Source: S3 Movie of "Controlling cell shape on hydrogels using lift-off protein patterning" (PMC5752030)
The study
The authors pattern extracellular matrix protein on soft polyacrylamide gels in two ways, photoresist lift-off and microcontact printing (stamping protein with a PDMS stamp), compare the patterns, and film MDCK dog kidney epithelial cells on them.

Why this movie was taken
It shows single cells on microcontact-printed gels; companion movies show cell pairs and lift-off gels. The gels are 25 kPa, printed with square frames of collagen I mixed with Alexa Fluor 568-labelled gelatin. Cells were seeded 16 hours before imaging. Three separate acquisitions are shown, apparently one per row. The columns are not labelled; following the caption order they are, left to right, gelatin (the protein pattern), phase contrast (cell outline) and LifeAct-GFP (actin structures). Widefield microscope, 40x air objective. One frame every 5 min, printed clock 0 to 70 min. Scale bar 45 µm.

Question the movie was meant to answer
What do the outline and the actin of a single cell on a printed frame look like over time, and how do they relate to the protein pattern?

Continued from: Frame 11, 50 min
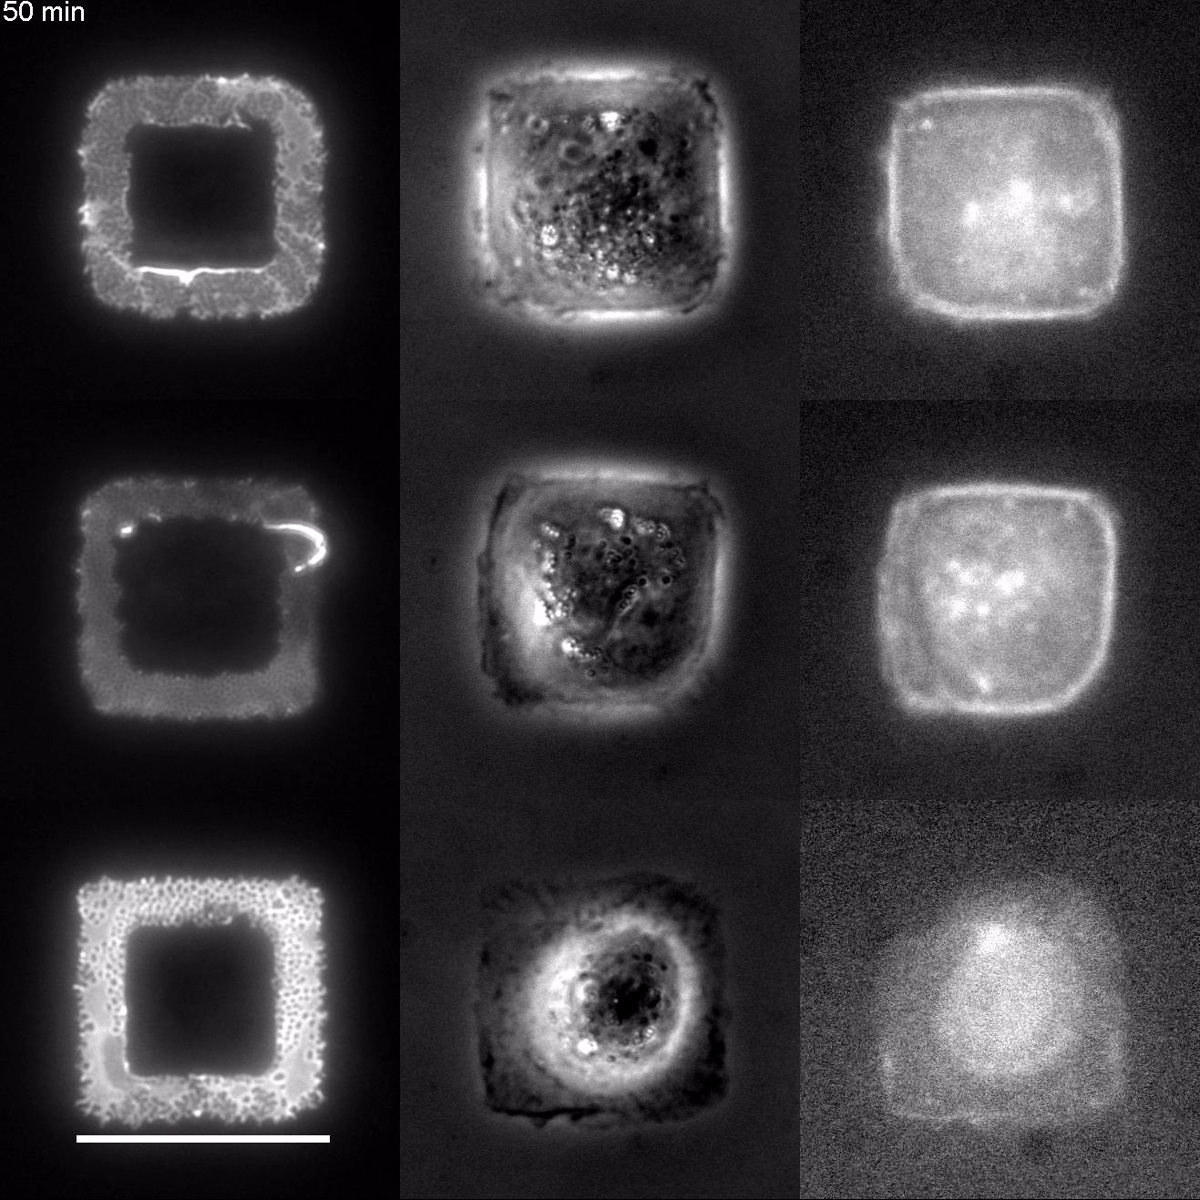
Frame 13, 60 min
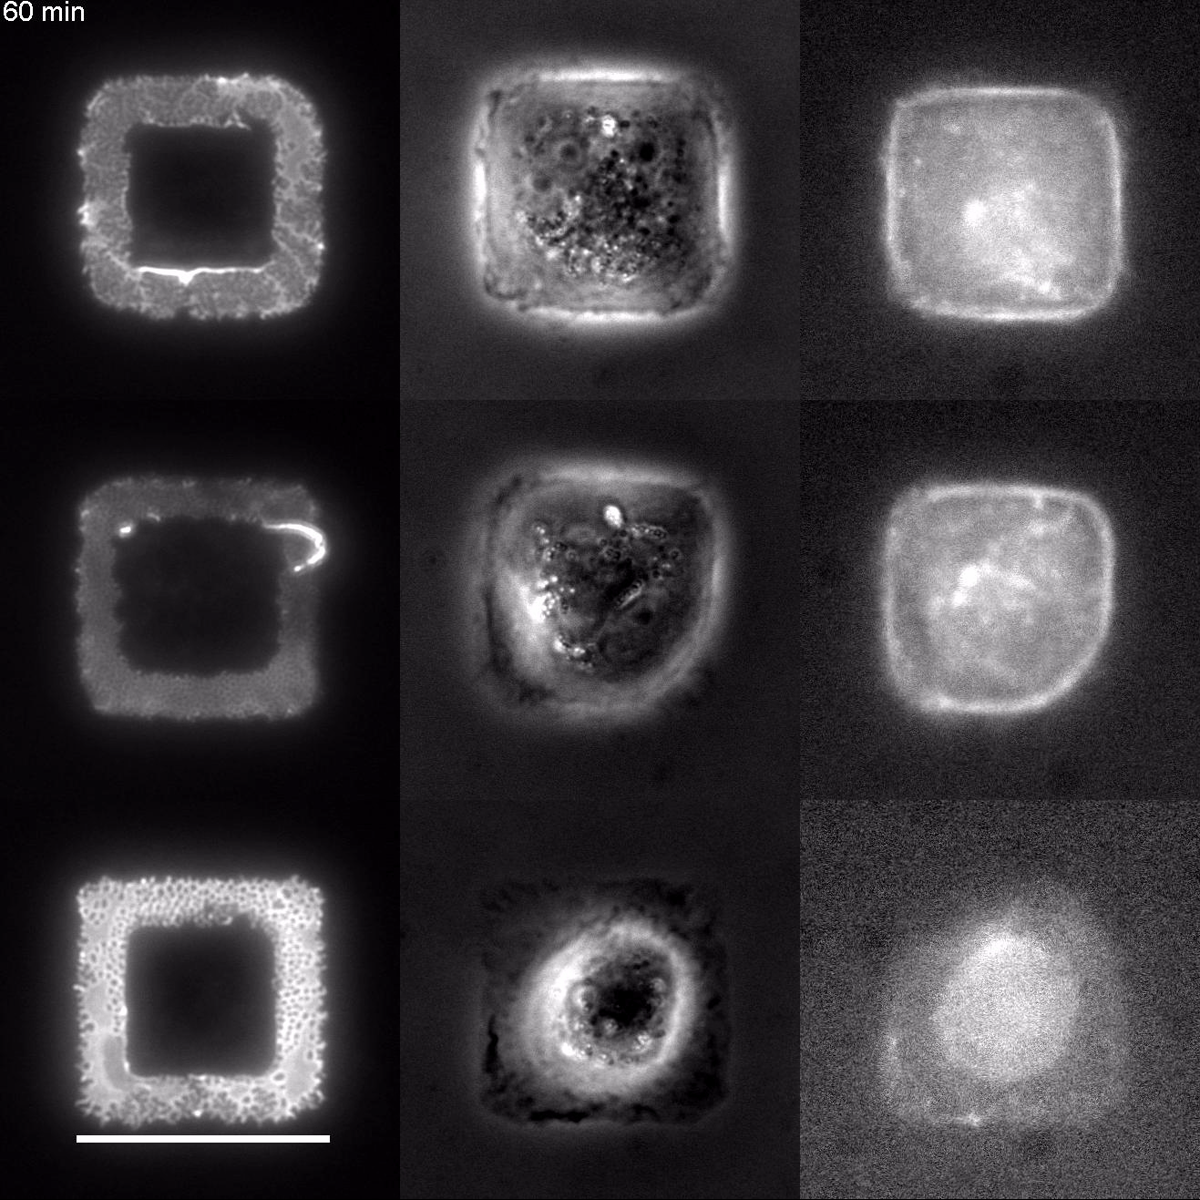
The middle cell lets go of more of its pattern. Its lower right corner retracts another 2 µm over both 5-min steps until the LifeAct ring cuts across the printed corner, leaving protein uncovered by the main cell body; fine fringes outside the new edge may be retraction fibres. The print there stays in place as a layer, so lost ligand is not the apparent cause, but it moves outward by a further 0.25 µm, so the cell is probably releasing tension on the gel. The likely nucleus, an oval with two nucleolus-like bodies, turns its inner edge obliquely, roughly parallel to the retreating margin. The opposite side also remodels: the left bulge flattens by 55 min and the edge band becomes more continuous, while the inner arc fades. Its central LifeAct spots reorganise into a brighter focus with short streaks by 60 min, probably dorsal actin.

The bottom cell's body now changes little in size, and its compact upper spot broadens into a cap along the body's upper rim, so cortical actin stays enriched there. LifeAct withdraws further from the upper right corner, while small foci and folds continue at the skirt's lower left margin.

The top cell holds its ring while its inner actin patches shift towards the lower right. Its left printed corners keep easing outward, by 0.1 to 0.2 µm, so its pull may be falling although it stays spread.

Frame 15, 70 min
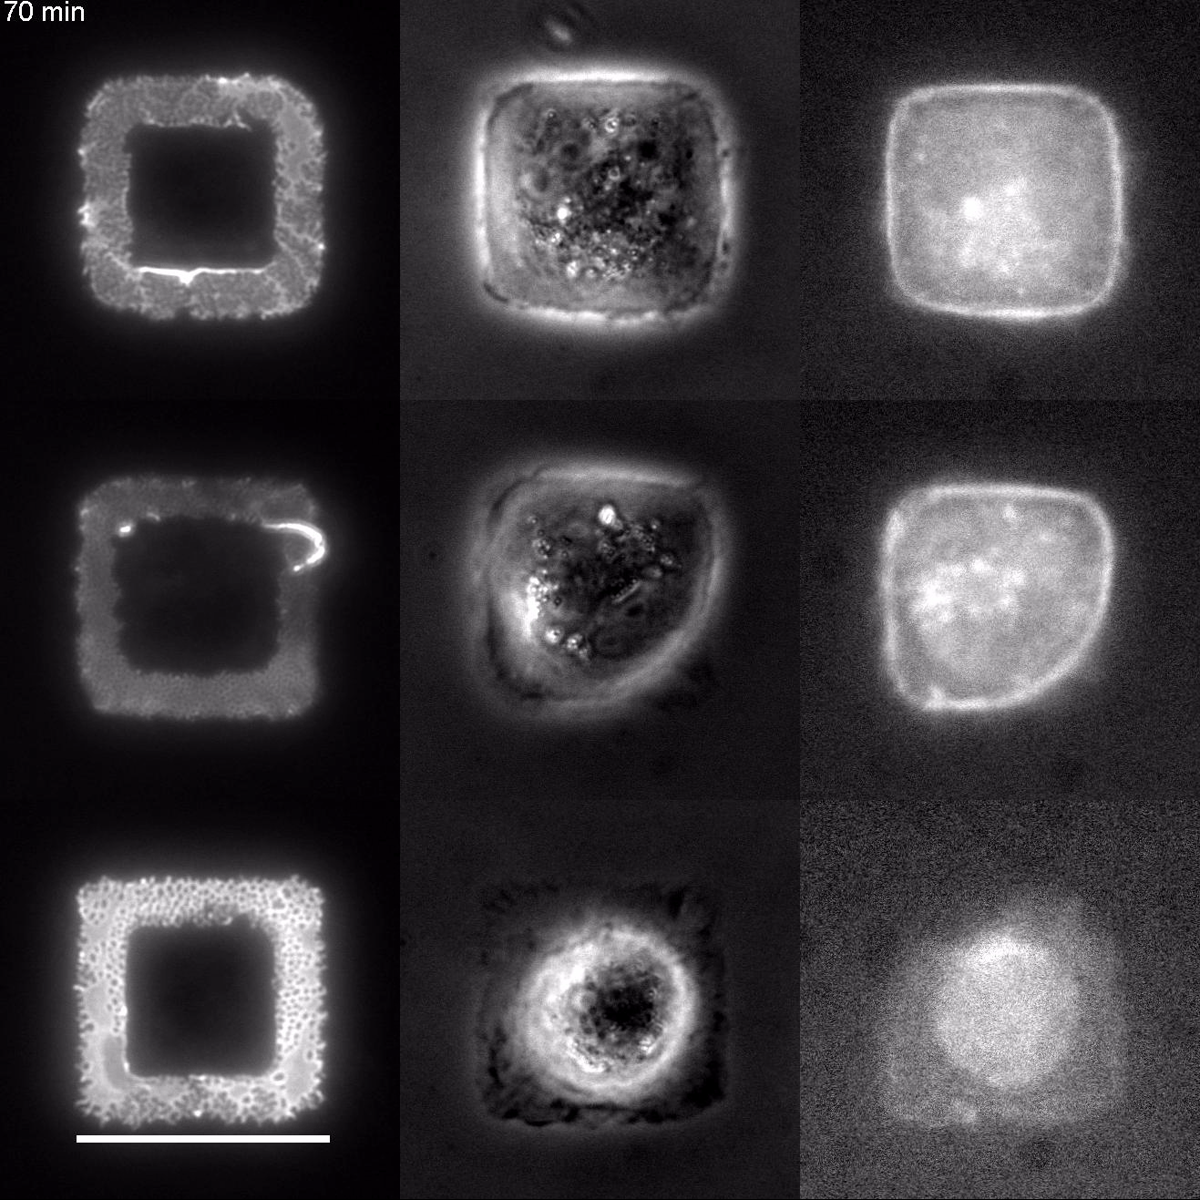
The middle cell keeps retracting from its lower right corner. Over both 5-min steps, its LifeAct ring moves in another 2 µm and flattens from a curve into a longer, straighter oblique arc between the upper right and lower left, consistent with a tensed cable spanning the gap between remaining anchor points. Ragged dark material persists over the vacated printed corner, so retraction fibres or thin membrane probably still cling there. The print's outward movement nearly levels off, adding about 0.15 µm, so most of the pull on that corner was probably released earlier. The thick body crowds towards the left side, narrowing the lamella, and a LifeAct focus brightens at the lower left corner by 70 min, perhaps a ruffle or a loaded anchorage. Its dorsal streaks break into scattered spots left of centre.

The bottom cell rounds its body to nearly circular with no further shrinkage, under a persistent LifeAct cap at its upper rim. LifeAct keeps the skirt's two lower corners but has left both upper ones, where faint phase-dark residue alone keeps the square outline. Lower left actin foci keep shifting.

The top cell retains its continuous, round-cornered ring, as its lower right patches fade. The pattern sets the outer limits, but contractility and adhesion apparently determine how fully each cell fills them.

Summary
Single MDCK cells fill printed collagen I/gelatin frames, presumably gripping the protein through integrins, and roof over the protein-free centre. LifeAct gathers mainly at the periphery, probably in contractile bundles, while short-lived folds, probably ruffles, form and collapse at the margins. The print keeps its texture, but its corners move outward as cells withdraw, so the gel had been under tension.

The top cell stays spread for 70 min. Its LifeAct side bands at 0 min become a continuous, round-cornered ring by 20 min, which persists; its printed corners nevertheless ease outward by 0.2 to 0.8 µm.

The middle cell spreads over its lower side by 15 min and remodels its left lamella, losing actin order around 30 min and regaining it by 40 min. Its lower right corner starts drawing in at 25 to 30 min and retreats about 8 µm by 70 min, leaving an oblique LifeAct arc, while the thick body shifts towards the left lamella. The print under that corner moves outward by about 1 µm, fastest between 35 and 50 min.

The bottom cell gathers its body inward mainly from 10 to 45 min and is nearly circular by 70 min. Its actin leaves the upper left corner by 25 min and the upper right after 40 min, while the lower skirt stays anchored.

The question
The movie answers this partly. Each outline follows the frame's outer border at 0 min, and the top cell's does so throughout. Its LifeAct ring lies over the printed bars, about 1 to 4 µm inside their outer edge, and rounds the corners, with folds outside it (20 and 40 min). No cell builds a stable square LifeAct band along the frame's inner border; the middle cell's inner arc borders its thick body instead. The match is not permanent: the middle cell leaves one corner and the bottom cell's actin leaves two, with only phase-dark residue keeping the bottom cell's square outline (50 to 70 min). Gel displacement gives a relative, uncalibrated sign of pull. Three cells without an adhesion label cannot establish what is typical or why corners fail.

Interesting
1. The bottom cell rounds over about 35 min while lower skirt and upper residue keep its footprint square. Mitotic entry is possible, but HeLa cells round in about 14 min (PMC3763371), and interphase cells losing adhesion also round and leave retraction fibres (PMC10165398). A companion cell on an evenly coated lift-off gel also draws in over 90 min, so a pitted print is not required. The cause is uncertain; a chromatin marker, longer filming and a death dye would separate these.

2. Printed corners spring outward where actin withdraws, in the middle and bottom cells here and at retracting corners in the companion movie, while a corner already abandoned there barely moves. Falling tension during retraction is well supported. Whether adhesions fail first, or the middle cell is repolarising towards its left lamella, is a guess. Faster traction imaging with paxillin, and myosin II inhibition, would test the order.

3. The top cell keeps a LifeAct focus left of centre in most frames, clear at 0 min and from 25 to 70 min. It could be a long-lived apical actin patch or actin at a vesicle. Confidence is low because widefield mixes heights. Confocal stacks with podocalyxin and an endosome marker would locate it.

